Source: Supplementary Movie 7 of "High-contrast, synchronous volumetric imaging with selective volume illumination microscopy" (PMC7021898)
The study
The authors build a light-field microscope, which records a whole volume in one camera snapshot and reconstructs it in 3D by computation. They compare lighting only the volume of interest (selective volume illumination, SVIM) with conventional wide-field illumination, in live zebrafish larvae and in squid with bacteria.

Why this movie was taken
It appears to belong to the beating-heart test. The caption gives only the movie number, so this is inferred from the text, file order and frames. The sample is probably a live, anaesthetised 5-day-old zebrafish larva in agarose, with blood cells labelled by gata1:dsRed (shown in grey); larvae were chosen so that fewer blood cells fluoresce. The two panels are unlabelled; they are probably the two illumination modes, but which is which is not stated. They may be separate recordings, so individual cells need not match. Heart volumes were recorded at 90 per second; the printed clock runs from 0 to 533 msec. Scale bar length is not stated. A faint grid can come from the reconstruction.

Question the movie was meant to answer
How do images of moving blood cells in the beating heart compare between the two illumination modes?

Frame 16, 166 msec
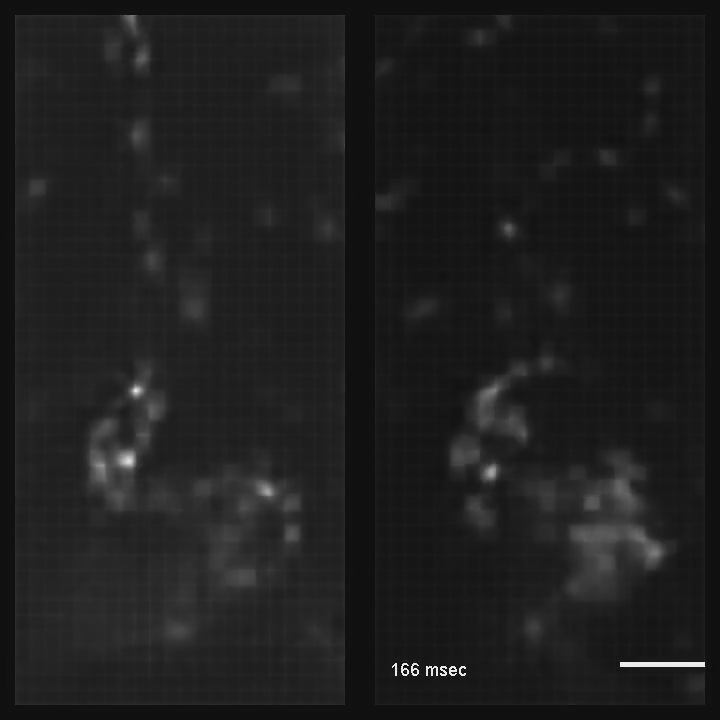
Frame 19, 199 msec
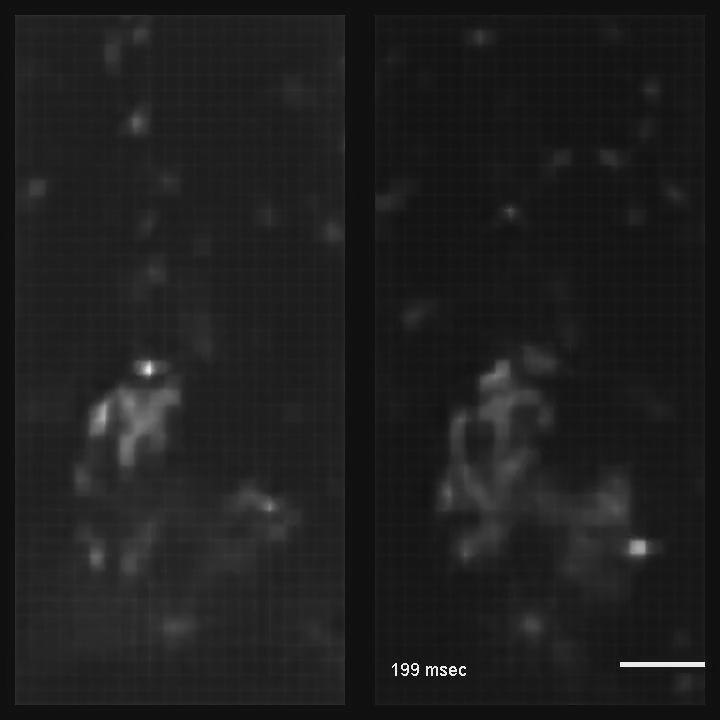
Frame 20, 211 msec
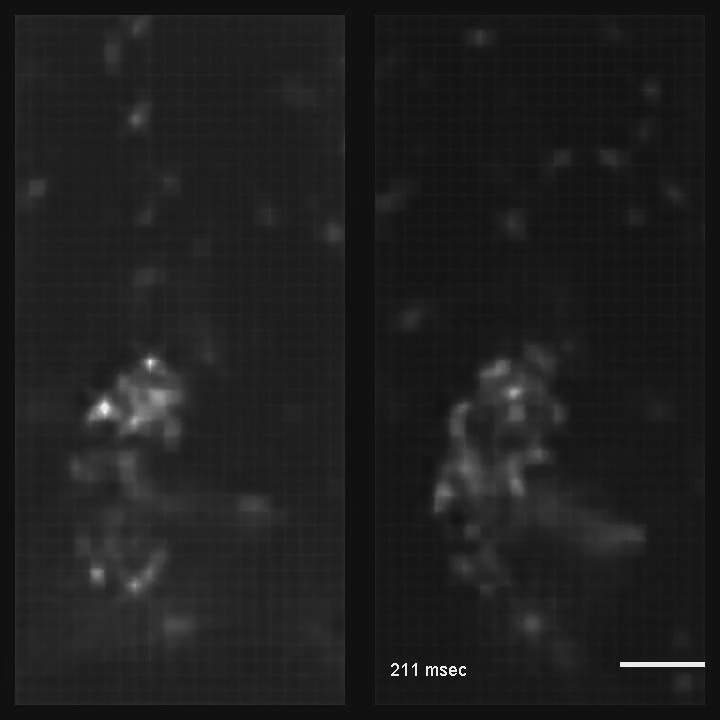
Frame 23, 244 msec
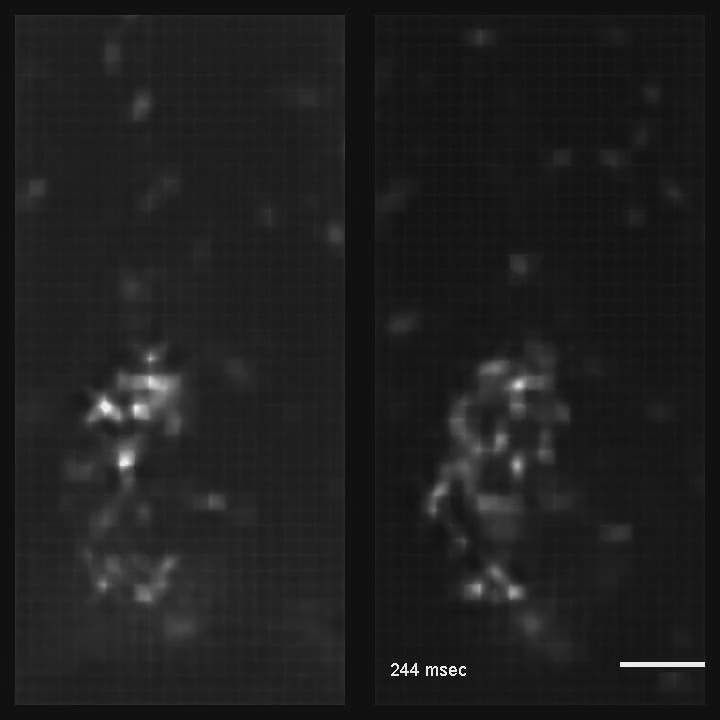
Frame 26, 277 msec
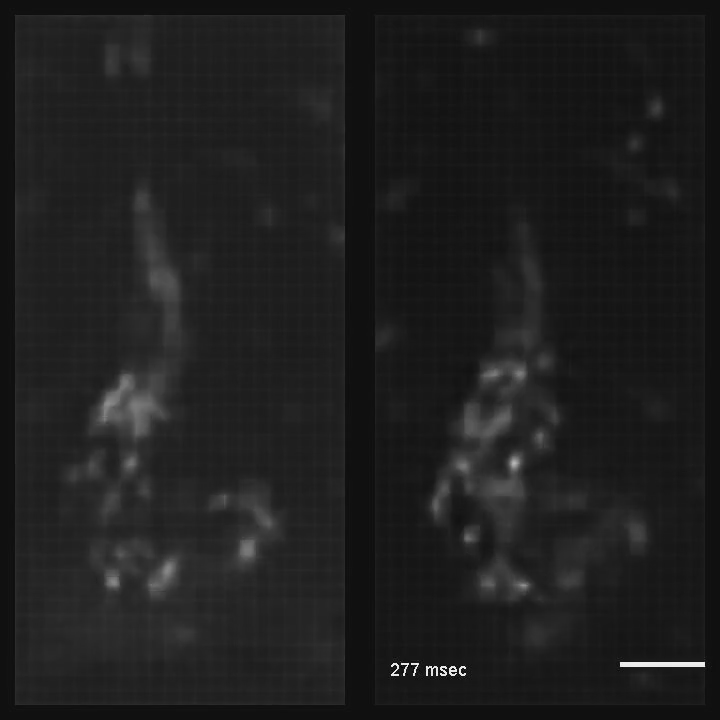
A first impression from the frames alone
One arterial cell appears to creep outward, pause and reverse as the ventricle fills. Seen: a spot in line with the outlet moves outward from about 155 to 188 msec, is nearly still at 199 msec, then goes back toward the heart through 211-244 msec, fastest early and slowing later. The notes report only the backward part and ascribe it to slow backflow. The turning point coincides with atrial emptying and ventricular expansion, so forward run-off appears to give way to reversal within one diastole. Possible causes are the bulbus being pulled as the ventricle lengthens, the valve plane moving, true reflux, or the relaxing bulbus drawing blood back. Its turning time argues against a simple passive run-off that only decays. The spot fades near the turn, so identity is inferred.

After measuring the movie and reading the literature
Blood cell's U-turn is probably a side branch
A blood cell above the zebrafish heart does move out, stop and come back in the flattened movie, but the few similar turns seen do not all fall at the same moment of the beat and the returning spots head towards the mouth of a side artery, so it more likely rounds a bend in a vessel than shows blood reversing in the main outlet.

The test that would settle this, the depth of the returning leg, cannot be run: Movie 7 is a flat projection. What follows rests on few events.

The motion is real. One spot in the SVIM panel moves outward from frame 14, slows from 0.80 to 0.01 mm/s, stops at y 211 in frames 18-19, and returns to y 278 by frame 25. It stands far above background, and tracking forwards or backwards gives the same path. As the first reader said, this turn coincides with the start of ventricular filling.

Reversal of the arterial column is not supported. Of four clear turns in Movies 4 and 7, two coincide with filling and two precede it, so timing alone does not decide. But one cell in the same segment of the wide-field panel travels outward from y 279 to 201 through filling, and another spot moves outward through filling in SVIM beat 2. The wall does not carry the cell: in the phase-matched endocardium movie the top of the bulbus is fixed, its lower edge moves the opposite way, and its width falls from 84 to 62 px, so it is not expanding to draw blood back.

Anatomy in projection fits better. Both clear turns in Movie 7 lie at the same level, by the ring-like top of the bulbus. The target's image turns from sharp to blocky there, suggesting a change of depth (inference). Three of three returning spots follow one curve bending towards a left lateral vessel, and streaks run into that vessel after ejection begins. In Movie 4 both turning cells, one of them tracked by the authors, leave down a right side branch. So this is probably forward flow round a bend into an arch artery (about 60%).

Against this, the returns overlie the bulbus, none of the three was followed into the left branch, a box-intensity test of that step was inconclusive, and in one case an outgoing and an incoming spot share the same line. An eddy inside the bulbus remains possible (about 23%). True reflux is less likely (about 8%): the target stops short of the lower edge of the bulbus.

The paper's text does not discuss this. Supp. Fig. 7d shows two stills containing the cell, and Movie 4 plots a hairpin without comment. Backward flow in the zebrafish outlet before 144 hpf is published (PMC6779468), so even reflux would not be new.

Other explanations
(a) Recirculation/eddy inside the bulbus, about 23%. For: in frames 14-17 one spot goes out and one comes in within about 10 px of the same x (1 pair); 3 of 3 return legs overlie the bulbus. Against: one shared route ending near a branch mouth. (b) Whole-column reversal or reflux as the ventricle fills, about 8%. For: 2 of 4 turns coincide with filling; all 3 Movie 7 return legs are moving inward during part of filling; reverse outflow is published at this age. Against: 2 of 4 turns precede filling; a wide-field-panel cell in the same segment moves OUTWARD from y 279 to 201 (frames 14-23) through filling; in SVIM beat 2 a spot goes outward 176 to 156 in frames 43-47; the target stops at y 278, short of the bulbus lower edge near 330. (c) Wall or valve-plane pull, about 2%: in Movie 6 the upper bulbus edge stays at y 223-225, axial image shift is <=0.05 px, and the lower edge moves OUTWARD 345 to 329 while the cell moves inward 67 px. (d) Relaxing bulbus sucking blood back, about 1%: width falls from 84 px (frames 10-11) to 62 px (frame 22). Caveat for c,d: separate, phase-matched recording. (e) Two cells exchanged at the turn, about 6%: signal changes fourfold, but only one spot is ever there.

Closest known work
Nearest: PMC6779468 (passages read): same gata1:dsRed; kdrl:EGFP labels; bidirectional flow in the zebrafish outflow tract until functional valves at 144 hpf, with the reverse-flow window quantified. So backward cells in the 5 dpf outlet would be expected. What is left: only the single-cell out-and-back path in the distal bulbus, which the passages read do not describe and which the source's Movie 4 already tracks in a similar form. PMC8284633 (passages read): light-field tracking of gata1a:dsRed cells, flow reversal across valves at 3 dpf, not in the bulbus. PMC2773122 (abstract only): reversing flow between atrium and ventricle. PMC7021898 (source): hairpin track in Movie 4.

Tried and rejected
Wall motion as cause. Whole-column reversal, weakened rather than excluded. A strict 'place, not phase' claim: dropped, because 2 of 4 clear turns coincide with filling. Right-hand descending cells as evidence of reflux: they pass outside the bulbus outline towards a right lateral vessel. Box-intensity test for branch entry at systole: inconclusive, the ejection jet fills the box. A slow inward drift in the Movie 4 kymograph, frames about 25-97, was seen but not localised and is not used. Searches for bulbus recirculation in larval zebrafish found no direct report; limited, title-and-abstract searches.

